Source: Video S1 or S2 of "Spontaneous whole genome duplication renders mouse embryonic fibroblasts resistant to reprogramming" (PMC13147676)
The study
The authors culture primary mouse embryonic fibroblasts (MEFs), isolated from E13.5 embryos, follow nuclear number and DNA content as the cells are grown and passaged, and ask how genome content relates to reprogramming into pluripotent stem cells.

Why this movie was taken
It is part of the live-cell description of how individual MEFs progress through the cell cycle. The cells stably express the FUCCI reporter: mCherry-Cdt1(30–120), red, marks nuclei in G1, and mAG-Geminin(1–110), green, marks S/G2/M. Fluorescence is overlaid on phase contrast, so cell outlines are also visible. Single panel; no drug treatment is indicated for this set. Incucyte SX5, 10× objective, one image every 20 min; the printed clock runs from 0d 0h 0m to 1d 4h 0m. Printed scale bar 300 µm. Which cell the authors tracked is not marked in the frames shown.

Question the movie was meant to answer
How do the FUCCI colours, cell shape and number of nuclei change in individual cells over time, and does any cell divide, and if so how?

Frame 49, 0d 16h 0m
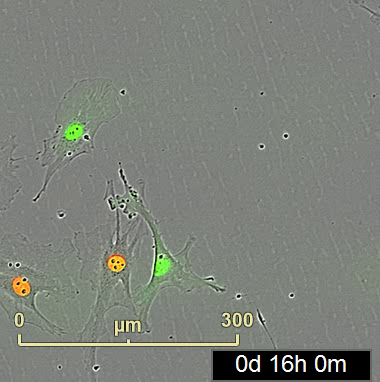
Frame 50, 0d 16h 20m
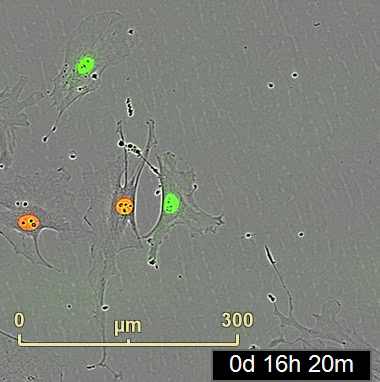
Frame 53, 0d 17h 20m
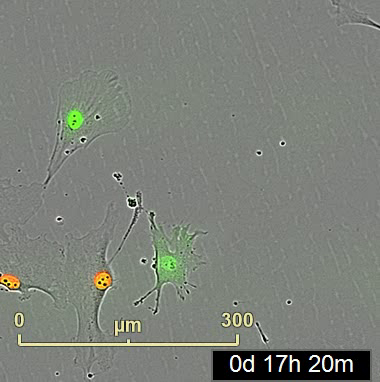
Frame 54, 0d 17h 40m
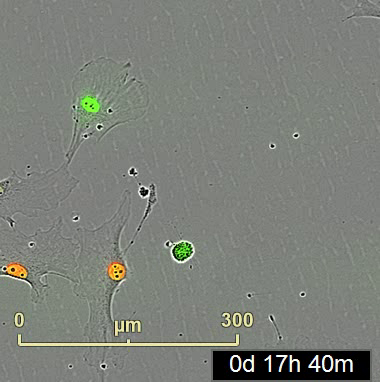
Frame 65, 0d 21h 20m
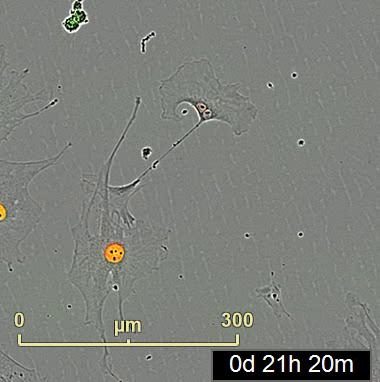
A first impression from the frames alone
Mitotic exit yields one binucleate cell instead of two daughters. Frames: a single Geminin-positive nucleus is followed by a rounded Geminin-filled sphere (17h40), then Geminin loss and a lobed mass (18h to 18h20). By 19h there is one spread disc with two nuclei, which later gain faint Cdt1. Established: APC/C removes Geminin at mitotic exit, and furrow failure gives binucleate cells. Inference: nuclear division was completed and cytokinesis failed, without any drug listed for this set. This is a direct route to higher genome content in primary MEFs, but one cell gives no rate.

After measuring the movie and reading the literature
Fibroblast divides its nucleus but not itself
One cultured mouse embryo fibroblast rounds up and exits mitosis but flattens again as a single cell with two nuclei instead of two cells; the paper itself shows this same cell as its example of failed cytokinesis.

One of the two mitoses seen in this movie ends with a single cell carrying two nuclei. What cannot be tested here comes first: there is no DNA or membrane marker and only one image per 20 min, so ploidy and the step that failed are unknown.

The tracked fibroblast has one nucleus in every sampled frame from 1 to 53. Geminin fills the cytoplasm and the cell rounds at frame 54. Green falls from 22613 summed units to 997 at frame 55 and zero at 56, while a neighbour stays bright, so this is mitotic exit and not bleaching. The body stays compact in frames 54-57 (aspect ratio 1.1-1.3), then respreads as one disc with two nuclear profiles. Both nuclei gain Cdt1 and remain in one outline to the end. Where they can be split automatically, in five frames, their sizes are similar.

Some measurements do not help. Smoothing merges the two nuclei in most frames, so there the count rests on the eye. Counting objects does not distinguish failure from success, because control daughters remain joined for many frames; aspect ratio does, the control reaching 2.3-2.6. The second mitosis in the movie is lobed as well, so the lobes at frames 55-56 say nothing about a regressing furrow. That cell gives a mononucleate cell, with a probable sister seen only when the field shifts.

Of four other movies, one repeats the failure: the probable DMSO movie, where a cell with one green nucleus becomes binucleate. The probable p38-inhibitor movie shows a followed cell making two daughters. The slippage cell stays round in frames 88-95 and returns with one misshapen nucleus, and the endoreplication cell does not round in the sampled frames. These are chosen cells and give no rate.

Cytokinesis failure after nuclear division is the best explanation for this cell. Re-fusion within a 20-min gap is unlikely but not strictly excluded. Its cause is untested, and phototoxicity is not ruled out by the movie, although the authors report none.

The source paper already says all of this. Fig. 1E, row CF, shows this very cell; Fig. 1F counts such failure as over 80% of genome-doubling events; Fig. S3 shows another cell doing the same, then dividing; Fig. 3B links incidence to p38. Two Fig. 1E panels carry times 40 min earlier than the movie clock, judged by eye. Outside the source, the nearest paper opened reports binucleation in Hipk2-null primary MEFs. The finding is real and correctly read, and nothing in it is new.

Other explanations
1. Daughters separated and re-fused between frames (about 0.02). For: 20-min gaps; object counting cannot separate daughters joined by a bridge. Against: the body is compact in all four frames 54-57, while the control is already elongated one frame after its compact stage.
2. A second cell's nucleus over a mononucleate cell (below 0.01). Against: no cell overlaps the sphere, and the two nuclei stay touching as the cell moves through frames 58-86.
3. Mitotic slippage with a lobed nucleus (about 0.02). Against: two smooth nuclei of similar size; the slippage cell stays round in frames 88-95 and returns with one misshapen nucleus.
4. Already binucleate (below 0.01). Against: one nucleus in all sampled frames 1-53.
5. Display, bleaching or splicing artefact (below 0.01). Against: checks.
6. Phototoxicity as a trigger: not excluded, as no unilluminated control exists here. Against: the paper states none was observed, and it shows binucleate cells in ordinary culture images.

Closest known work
Nearest: PMC13147676 (source, opened): same cell, same reading, with rates. Nothing is left as new.
PMC4496358 (opened, passages): more binucleation and longer cytokinesis in primary Hipk2-null than wild-type MEFs by live imaging; 31% failure in E1A/Ras Hipk2-null MEFs. Same outcome; gene loss, no FUCCI.
PMC554097 (opened, passages): binucleate human fibroblasts and MEFs made with drugs.
PMC4505553 (opened, passages): cytokinetic failure in vimentin phospho-mutant mouse fibroblasts.
PMC4751386 (opened, passages): FUCCI imaging of incomplete cytokinesis in osteoclasts.
PMC5293263 (not opened, abstract seen): p38alpha loss raises cytokinesis failure in hepatocytes, opposite in direction to this paper's p38 result.

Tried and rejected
Automatic nuclear counting: merges the touching pair in most frames. Red-area threshold: one merged region. Object counting as a test of separation: fails on the control, which stays one object through frame 36; only aspect ratio discriminates. Lobing as a sign of furrow regression: rejected, present in the other mitosis too. Sister search, overlap, frame repeats, bleaching: none explains the event. DNA content: not measurable here.

